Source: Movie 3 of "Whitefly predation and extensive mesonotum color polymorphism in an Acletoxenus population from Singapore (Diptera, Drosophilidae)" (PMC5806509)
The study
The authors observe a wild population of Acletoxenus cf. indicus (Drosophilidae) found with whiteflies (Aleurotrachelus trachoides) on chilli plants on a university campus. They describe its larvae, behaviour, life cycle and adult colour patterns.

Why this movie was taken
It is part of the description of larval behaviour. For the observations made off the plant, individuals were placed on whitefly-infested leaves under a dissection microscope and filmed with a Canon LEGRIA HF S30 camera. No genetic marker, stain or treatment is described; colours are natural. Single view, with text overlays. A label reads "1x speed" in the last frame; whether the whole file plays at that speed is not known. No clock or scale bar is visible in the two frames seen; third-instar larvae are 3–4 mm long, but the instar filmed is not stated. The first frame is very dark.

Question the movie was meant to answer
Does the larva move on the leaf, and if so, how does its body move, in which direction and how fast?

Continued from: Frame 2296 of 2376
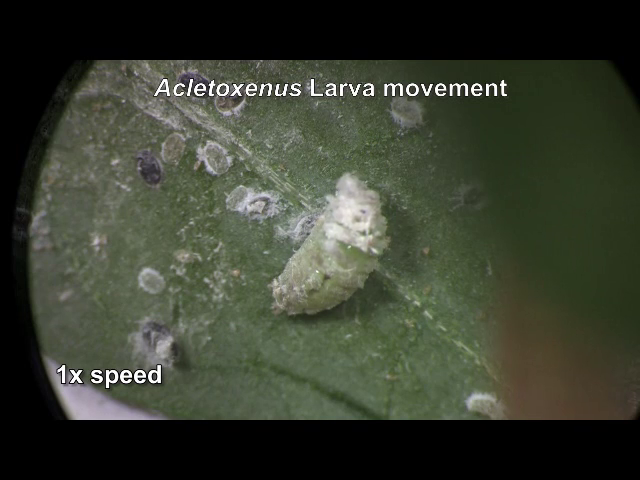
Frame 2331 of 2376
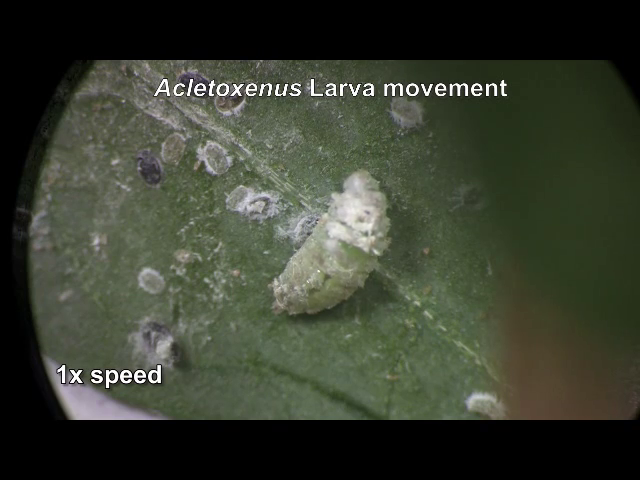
The larva starts to ease out of its turn, swinging its head back away from the whitefly at its flank. The tip moves by nearly a tenth of a body length, mostly after frame 2308, in roughly a second at 1x and 30 frames per second. The wax-covered segments just behind it move less, and the thinly coated tail stays fixed, so the bending is concentrated near the head while the rest of the body grips the leaf. Longitudinal muscles on the inner flank probably relaxed, perhaps with the opposite flank contracting, as body fluid restored the shape.

The head tip also becomes rounder and clearer, projecting slightly beyond the thick wax. It may have been lowered toward the leaf or pushed out by fluid pressure, but no mouth hooks are resolved. With no shortening passing along the body, this is searching or reorientation rather than a peristaltic step.

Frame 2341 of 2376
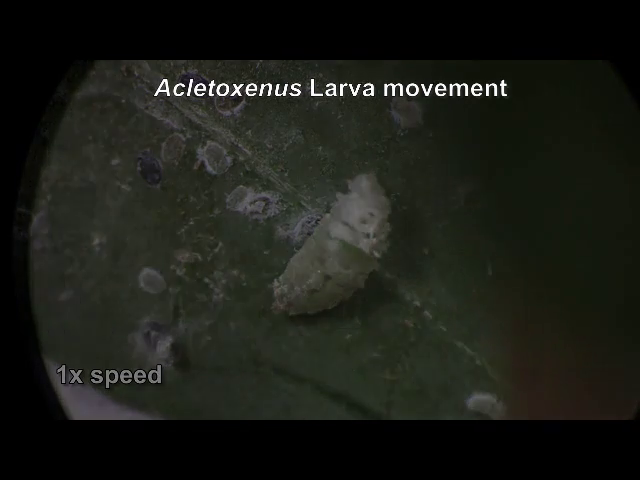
The larva probably continues easing out of its bend. Its head tip shifts slightly farther from the whitefly at its flank, by no more than about a twentieth of a body length, while the thinly coated tail and the mid-body keep their places against that whitefly and the midrib. This covers only about a third of a second at 1x and 30 frames per second. The direction matches the preceding swing, so flank muscles near the head are probably still relaxing or being opposed while the rest of the body grips the leaf. The shift is small, and the picture is fading out, which softens the tip's outline.

No shortening passes from crease to crease here. As the real-speed footage fades, it has shown repeated head swings and two slow forward steps, each with the tail moving before the trunk. With the head-to-tail order of the 4x backward strides, they support the authors' account of peristalsis in both directions.

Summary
The larva crawls as a legless hydrostat: segmental muscles probably squeeze body fluid to lengthen one region while another grips the leaf. The wax-covered end is its head, because that end stabs whiteflies in the authors' companion films. The opening stillness (frames 1–211) and the scene behind the second caption (to about 1392) are held images, not rest. At 4x, taking 30 frames per second, the larva first backs away tail first. Strides start at the head (213–249) and carry it a little over half a body length in 11 seconds (261–341), its head tip leaving a wax-ringed whitefly only at about 301. It then searches with its head (356–651), drags a white whitefly case a short way (657–693), reaches the leaf margin head first and backs off (814–896). It turns, travels head first and nudges the same case with its bare head tip (1113–1137). At real speed it mainly swings its head, but takes two slow forward steps (1706–2001 and 2001–2296), each starting at the tail. Flank muscles contracting unequally probably steer it. Stabbing and feeding are never visible.

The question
Largely answered. The larva moves both ways: backward at frames 213–341 and 814–896, forward at 651–814, 1014–1211 and in the two real-speed steps. Movement passes from head to tail in backward strides, taking a little over a second in the clearest one, and from tail to head in forward steps, taking one and a half to two seconds. This matches peristalsis and the wave directions of Drosophila, though single creases were not followed and some 4x strides are ambiguous. It also turns by bending. Backward speed is about 0.05 body lengths per second (261–341), with strides about three seconds apart. The real-speed steps gain about a tenth of a body length each, or roughly 0.01 body lengths per second averaged over 10 seconds. If it were a 3–4 mm third instar, these would be about 0.15–0.2 and 0.03–0.04 mm per second, well below the 0.64 mm per second of third-instar Drosophila crawling forward [PMC9199175]. Instar and frame rate are unconfirmed.

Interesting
The larva carries wax mainly on its head half, with creases left bare (frames 246, 1411). The companion caption says emptied whitefly cases are glued on with mucus, and a case is dragged during contact with the waxy flank (657–693), so the coat may grow where the head handles prey. Its presence is clear; the reason for its position and its protective value are guesses. Comparing predation on cleaned and coated larvae would test its use.

The head touches the displaced case for about three seconds, moves it and leaves (1113–1145). This could be the rejection of an emptied case, or a failed attempt to lift or glue it. The contact is clear, the reason uncertain. Offering full and emptied cases would separate these.

The larva was quickest when backing. It may retreat from handled prey or from the leaf edge (814–896) and use slow forward steps with head swings to search. The few strides make this weak. Tracking larvae on leaves with and without prey, near and far from margins, would test it.

